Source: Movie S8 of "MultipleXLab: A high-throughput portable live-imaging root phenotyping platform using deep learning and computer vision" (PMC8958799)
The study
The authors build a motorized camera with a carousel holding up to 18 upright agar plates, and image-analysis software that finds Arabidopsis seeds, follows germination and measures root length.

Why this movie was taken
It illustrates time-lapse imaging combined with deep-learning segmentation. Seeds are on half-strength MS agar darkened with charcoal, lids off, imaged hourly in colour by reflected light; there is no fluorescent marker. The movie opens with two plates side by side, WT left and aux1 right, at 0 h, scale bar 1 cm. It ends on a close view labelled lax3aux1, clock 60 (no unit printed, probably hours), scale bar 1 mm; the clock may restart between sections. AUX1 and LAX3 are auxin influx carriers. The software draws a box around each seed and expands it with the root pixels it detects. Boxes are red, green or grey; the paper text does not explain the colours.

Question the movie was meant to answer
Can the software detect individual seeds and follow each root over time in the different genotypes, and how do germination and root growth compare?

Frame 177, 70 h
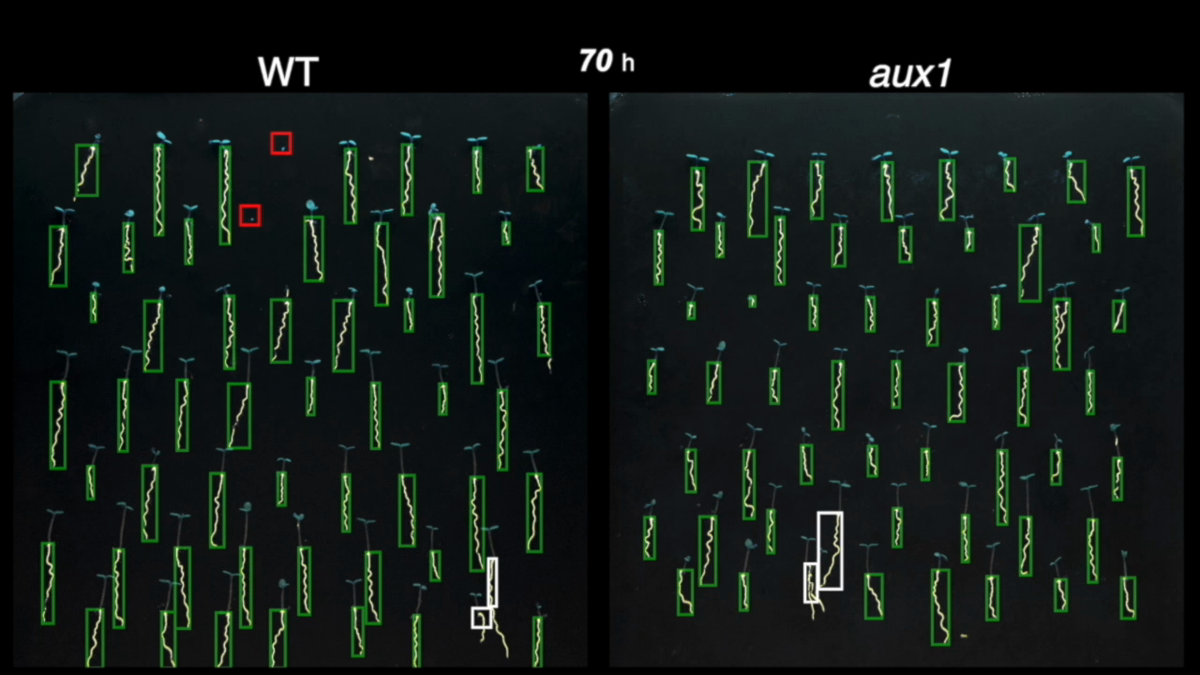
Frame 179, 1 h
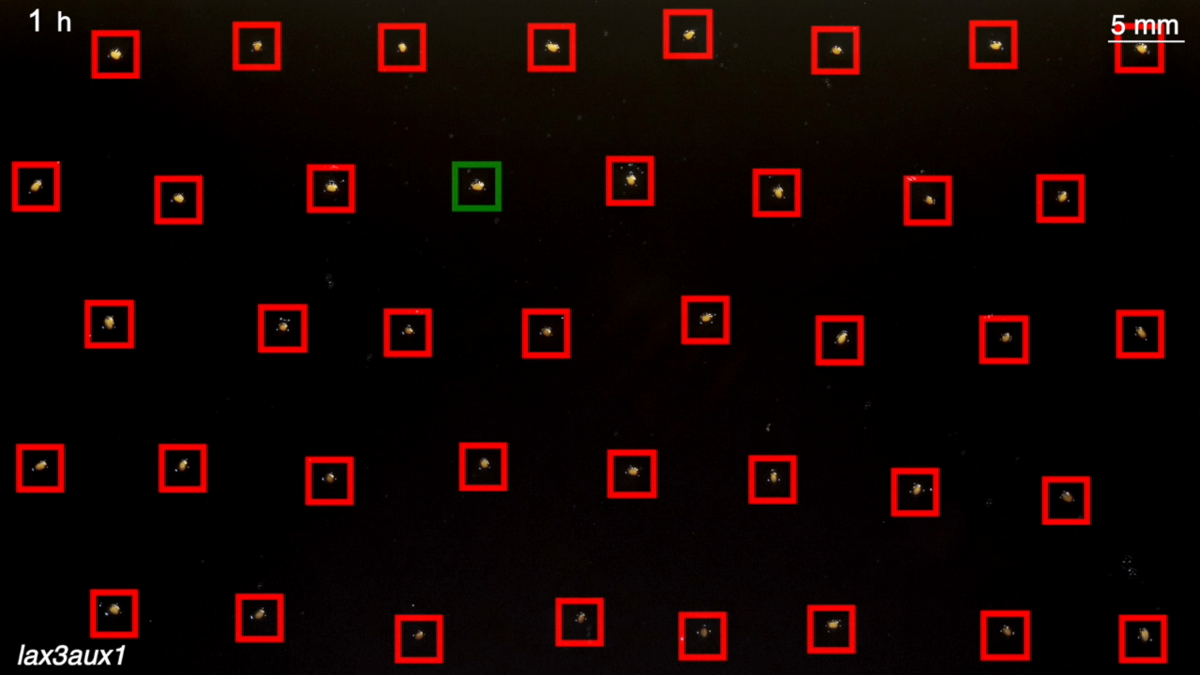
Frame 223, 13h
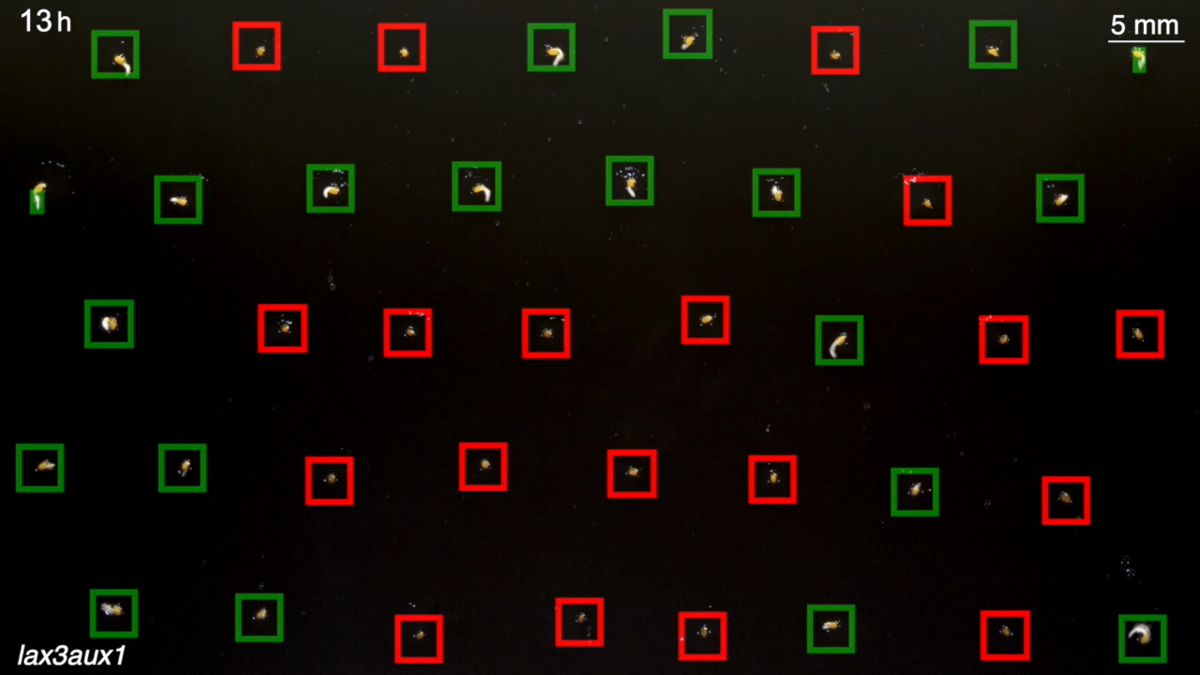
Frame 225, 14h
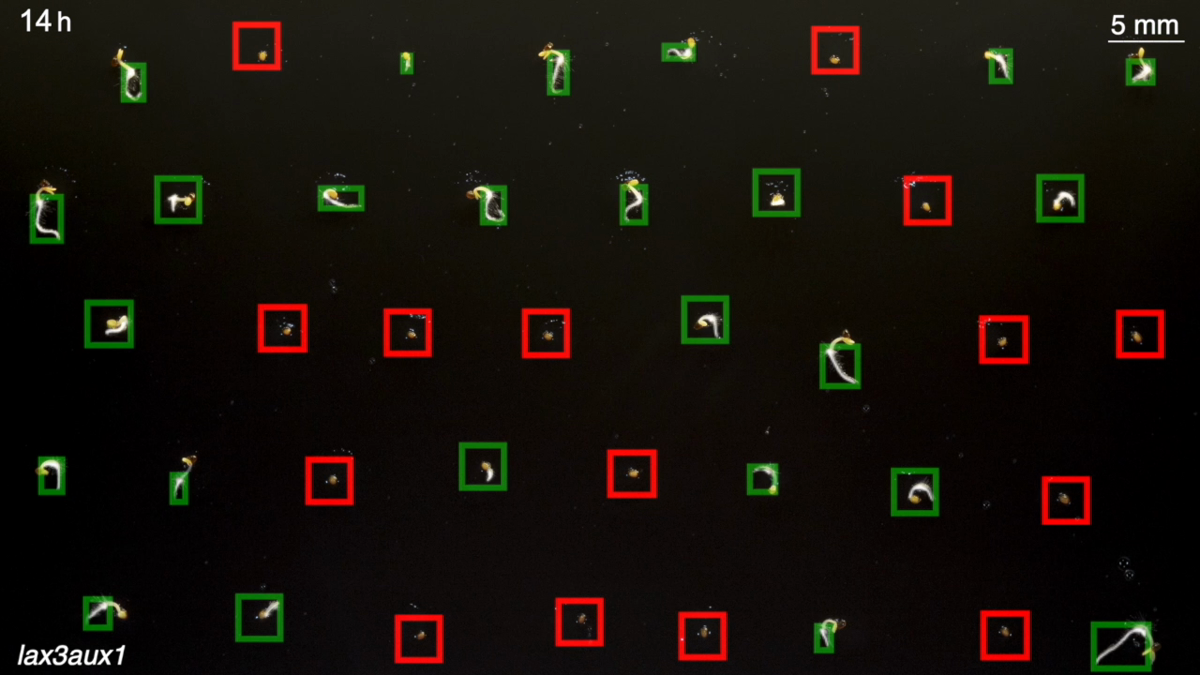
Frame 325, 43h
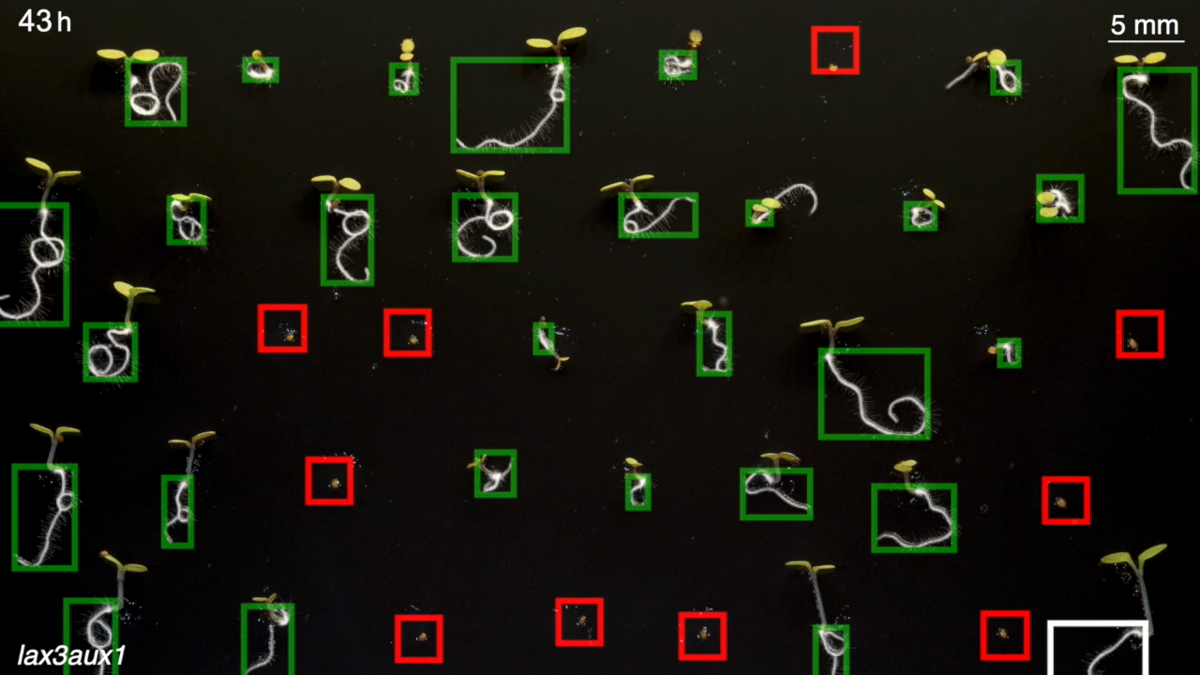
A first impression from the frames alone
Hypocotyls lengthen from the top to the bottom of the plate in all three genotypes. Seen: by 54-70 h, top-row WT and aux1 seedlings carry open cotyledons almost directly above the root, while lower-row seedlings lift theirs on long thin stalks. The lax3aux1 plate shows the same trend by 35-60 h, with short shoots in the top rows and tall stalks at the left of the fourth row and in the bottom row. Age alone does not explain it, because some top-row WT seedlings with very long roots still have almost no visible stalk. Established: dim or far-red-rich light promotes hypocotyl elongation. Inference: light probably falls off from top to bottom of the plate, so seedlings of one genotype develop under different conditions. That could also affect root growth and germination, and would bias genotype comparisons.

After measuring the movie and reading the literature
Seedling stems lengthen down upright, top-lit plates
On the four upright plates measured (wild type twice, aux1 and lax3aux1), stems of seedlings in the lowest rows were about 2.5 to 3 times as long as in the top row; weaker light lower down, with the grow lamps along each plate's top edge, is the likely but untested cause.

The deciding experiments, a light reading at each row or an inverted plate, are not available, so the cause below is an inference; the length difference is measured.

An Arabidopsis seedling lengthens its hypocotyl, the stem below the seed leaves, when light is weak. The first reader saw stems getting longer from top to bottom. That is right for the four plates I counted. At 70 h all 12 measured WT seedlings in the two lowest rows, and all 13 of aux1, exceed the longest top-row stem; on an independent WT plate in Movie S9 it is 11 of 12. Medians rise from about 1.6 to 5 mm in WT and 1.5 to 4 mm in aux1. Age does not explain it: germination-matched WT seedlings with equal roots (11.5-11.6 mm) have stems of 1.9, 3.9 and 5.4 mm in the upper, middle and lower rows. Hand readings of 21 lax3aux1 seedlings agree (rho 0.69), without age correction. The rise is not smooth: WT steps up at row 4, and below that the trend is weak (rho 0.27-0.40).

Weak light low on the plate is the natural reading. Fig. 1K shows lamps along the top edge of the plate windows, with the glow fading downward. Ungerminated seeds also look dimmer lower down, but flash and image processing confound this, and one plate brightens again in its last row. Graded inhibition by light is well known (PMC4200516).

The authors already say that bottom rows become light-deprived and etiolated, and blame shade from top-row cotyledons around day four. I favour lamp position, modestly. Each row's leaves span at most a fifth of the plate width at 54 h, when the WT trend is already 0.76, and seedlings with more neighbours just above are not measurably taller. Yet that test is weak, cumulative shade is not excluded, and the timing fits both. The single striking lax3aux1 case, a tall stem under ungerminated seeds, was also an early germinator.

The reader's further worry about germination and root growth gets little support. Germination time does not follow row (p>0.3 on three plates). Root length shows only a weak early WT trend (rho 0.33, p=0.016 at 46 h; 0.09 at 70 h) and none in aux1 or the second WT plate.

So this is a true position effect that the source paper already acknowledges in words. What remains new is its size, its independence of germination time in WT and aux1, and an untested alternative cause. Figs 1, 5, 6, 7 and 10 were viewed; the supplement's images could not be displayed.

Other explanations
1. Shade from cotyledons of upper rows, the authors' own explanation. About 25% as main cause; a contribution is likely. For: the trend strengthens as cotyledons expand, and clock 54 h may be about 78 h after plating (24 h growth-room step), close to their 'fourth day'; cumulative shade from many rows is not excluded. Against: each row's cotyledons span 9-20% of plate width at 54 h and 5-26% at 70 h. In rows 3 and below, height keeps an effect with the number of seedlings close above held fixed (WT 0.55 +/- 0.23, aux1 0.47 +/- 0.23 mm/cm at 70 h; S9 WT 0.30 +/- 0.31, not significant), and each neighbour adds nothing detectable (-0.63 +/- 0.87, 0.24 +/- 0.82, -0.36 +/- 0.98 mm). Intervals are wide and almost every seedling has 1 or 2 such neighbours, so the test is weak. One lax3aux1 seedling of row 5 (1 of 4 measured), the longest at 4.8 mm, stands under two ungerminated seeds, but it was also among the earliest to germinate.
2. Age or vigour: under 3%. Partial correlations 0.79-0.85, matched subsets. Not excluded for lax3aux1.
3. Imaging artefact, e.g. top-row stems foreshortened or hidden by leaves: under 5%. Stems are resolved in zoomed lax3aux1 views, but lean toward the camera was not measured.
4. Heat, humidity or agar-water gradient: about 5%, untestable here. Warmth at the top would by itself lengthen upper stems, the opposite; the interaction with light is unknown.

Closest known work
PMC8958799 (source, opened): nearest. Same bottom-row etiolation from too little light; differs in cause (cotyledon shade) and has no measurement.
PMC4200516 (opened in passages): hypocotyl suppression increases with red light at 17-22 C; same response, but at set light levels, not plate position; reverses at 27 C.
PMC5454864 (opened in passages): measured light falling with depth in shaded upright dishes; about root gene expression.
PMC4056540 (listing only): plant proximity lengthens hypocotyls; relevant to the shade rival.
Left as new: only the size of the effect, its independence of germination time in WT and aux1, and the lamp-position suggestion.

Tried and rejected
First cotyledon threshold missed dim bottom rows; lowered with background subtraction. One script failed and one returned nothing. Agar background as a light map: rejected, processed and inconsistent. Neighbour test: no effect found, low power. Row 1 versus row 2: p=0.026 WT, 0.065 aux1, 0.31 S9 WT; does not separate shade from lamp fall-off. Left-right position: no effect on residuals (rho -0.04, 0.03, 0.15). My first claim of no root effect was too strong: WT at 46 h has rho 0.33, p=0.016, or 0.47 among seedlings with a measurable hypocotyl.

